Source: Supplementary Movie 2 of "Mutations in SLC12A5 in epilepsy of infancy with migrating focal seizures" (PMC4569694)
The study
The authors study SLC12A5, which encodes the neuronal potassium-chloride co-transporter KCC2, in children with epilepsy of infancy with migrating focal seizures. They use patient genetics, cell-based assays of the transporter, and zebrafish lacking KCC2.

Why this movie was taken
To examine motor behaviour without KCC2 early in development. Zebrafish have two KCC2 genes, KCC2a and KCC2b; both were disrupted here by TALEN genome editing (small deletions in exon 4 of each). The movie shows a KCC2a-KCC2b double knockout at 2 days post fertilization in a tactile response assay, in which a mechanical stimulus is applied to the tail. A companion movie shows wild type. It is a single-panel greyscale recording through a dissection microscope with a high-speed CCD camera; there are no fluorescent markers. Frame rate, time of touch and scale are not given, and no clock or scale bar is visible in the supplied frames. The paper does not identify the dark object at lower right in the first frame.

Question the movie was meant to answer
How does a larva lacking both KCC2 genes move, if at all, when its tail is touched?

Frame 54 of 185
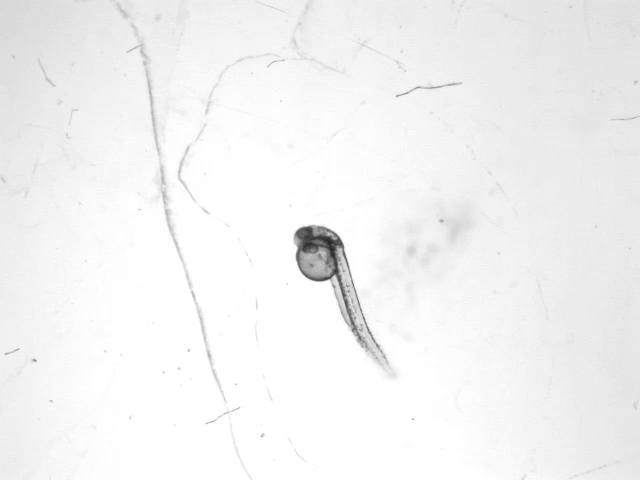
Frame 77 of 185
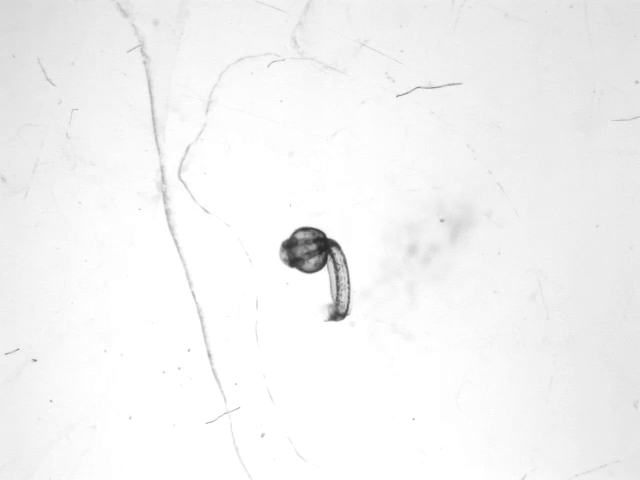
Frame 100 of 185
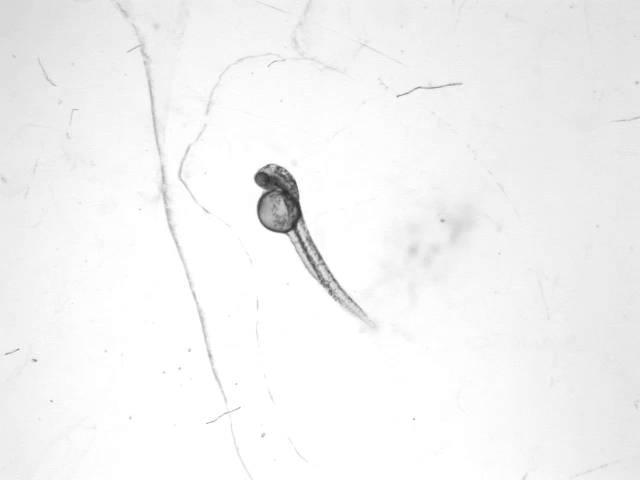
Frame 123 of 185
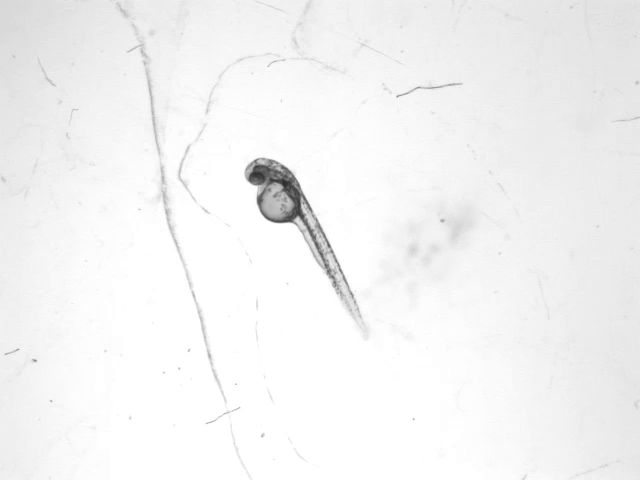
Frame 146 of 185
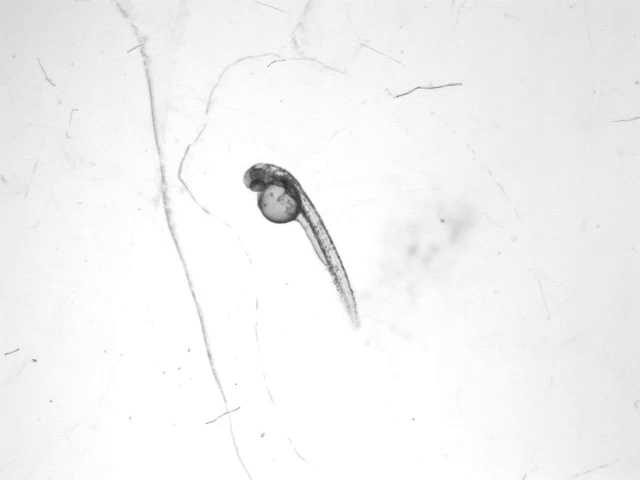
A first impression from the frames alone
Activity regrows after the touch response has stopped, peaks in a whole-body coil, then wanes. Seen: the touch-evoked beats stop by about frame 31. Bends then return at about 41-46, 57-58, 62 and 74-80, followed by a slow rhythm to about 111 and weak bends near 135 and 154. The gaps shorten toward the coil and lengthen after it. The strongest event therefore comes well after the touch. Simple decay of the stimulus drive would not predict a second, larger peak. Inference: weak chloride extrusion could let glycine and GABA activity feed excitation, giving a delayed afterdischarge that builds up and burns out, a possible motor correlate of a seizure-like event. Spontaneous coiling unrelated to touch is the main alternative, and this is one fish.

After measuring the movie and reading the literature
Mutant fish's touch response drags on in spasms
After one tail touch, the one filmed two-day-old fish lacking both KCC2 genes made a few fast beats, nearly settled, then made slow bends that grew and faded, most simply read as a drawn-out, badly patterned escape response, although a separate late discharge cannot be excluded.

The tests that would settle the cause are missing: there is one mutant, one touch, no untouched recording, no neural recording, and a wild type that swims out of view by about frame 49.

A normal two-day-old zebrafish answers a tail touch with a strong bend and quick left-right swimming. The wild-type movie shows this on a cycle of about four frames, with the larva turning upright. The one filmed larva without KCC2 makes a C-bend and a few fast, weakening beats, then stays mainly on its side and makes slow bends.

The first reader was right that these bends are real and that activity regrows. Motion of the fish falls from 3,834 pixels per frame during the touch response to 676 at frames 35-52, returns to about 2,000 through frame 111, then almost stops. Bends reach +16, +31, +22, +81, +40 and +23 degrees, with only two small opposite swings.

Three supporting claims fail or narrow. The fish does not stop at frame 31: the tail tip still moves 1.3-6.1 pixels per frame at frames 29-36, against 0.15 at rest, and a new bend is starting. The gaps do not shorten toward the coil: 15, 5 and 16 frames before, 17, 14 and 23 after. The coil is not the strongest event by motion (56% of the touch phase) or speed (9 against 23 pixels per frame). Its bend is probably larger than the first, but much of it leaves the image plane, so one camera cannot say.

The time scale is inferred. Published beat rates and the four-frame cycle give 6-12 ms per frame, so the file lasts about one to two seconds. Burst swims at this age are described as lasting a few seconds. The bends therefore fit within one escape episode.

The simplest account, about 70%, is a prolonged and badly patterned escape response. That is how the authors describe it: 'jerky spasmodic movements during the escape response'. Related losses of rhythmic swimming after touch are known when glycine signalling is disturbed, as shrinkage or twitching.

Evidence against this reading must be stated. The lull and regrowth are real; slow movement during the lull could be passive drift; and the small bends at frames 125-165 follow true stillness. A delayed discharge therefore remains possible, at about 15%. Chloride as the cause is untested. What is new is only the time course, in one fish.

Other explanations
1. Separate delayed afterdischarge or seizure-like crescendo (about 15%). For: six-fold lull, regrowth, rising then falling amplitude. Against: no complete stop before the coil, gaps do not shorten, coil motion is below touch-phase motion; 1 fish, no neural recording, no untouched control.
2. Spontaneous coiling unrelated to touch (about 7%). For: no untouched recording; the f125-165 bends follow true stillness. Against: the wild-type spontaneous rate is below 0.1 Hz by 26 hpf (PMC4925712), while six bends of one sign fall in probably under 1 s. The mutant's spontaneous rate is unknown.
3. Projection or roll as the main cause of the envelope (about 6%). For: view changes from side to dorsal at f73-81. Against: the tail is hooked or end-on and the body travels; a contributor, not the source.
4. Bilateral accordion-like shortening (about 2%). For: some dorsal curvature at f15-21 and f86-90; glycine-receptor block does this at 48 hpf (PMC7438329). Against: dips are explained by an end-on or hooked tail, and zigzag compression was not evident by eye.

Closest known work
Nearest: PMC4569694 (opened), same movie, 'jerky spasmodic movements during the escape response'. Left as new: only the time course (lull, regrowth, one-sided bends peaking at f78) in one fish.
PMC7438329 (opened): 48-hpf larvae with blocked glycine receptors respond to touch with bilateral contraction, body shrinkage or dorsal bending, then recover; same camera model, 200 fps. Differs: shrinkage, not serial one-sided bends.
PMC4925712 (opened, review): bandoneon (glrbb) touch-evoked bilateral contraction; shocked (slc6a9) trunk twitching instead of swimming at 2 dpf with arrhythmic muscle activation. Same: rhythmic swimming after touch is lost. Differs: gene, reported pattern.
PMC7029186 (opened): 2-3-dpf bursts last a few seconds, beats 20-40 Hz; used for time scale.
PMC11282723 (opened): gephyrinb mutants swim away from head touch normally at 5 dpf.
PMC6899022 (abstract only): gabrg2 knockout larvae, light-induced reflex seizures; a stimulus-triggered seizure precedent, different gene and stimulus.
PMC11513385 (abstract only): kcc2a knockout larvae, social and memory deficits.

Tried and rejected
Whole-frame difference as movement measure (includes the tool to f22); replaced by motion inside the fish mask. Projected length alone as bend size (confounded by roll and out-of-plane bending). First tracking script gave no output, rewritten. Wild-type track excluded at f5-8 (merged with tool) and after f33 (cut by the top edge). Late tip speeds excluded (tip detection jumps). Duplicated frames: no identical pairs, as mean difference never reached zero. Searches for a KCC2-null time course and for glra1, eaat2 or GABA-A touch phenotypes found no matching description.

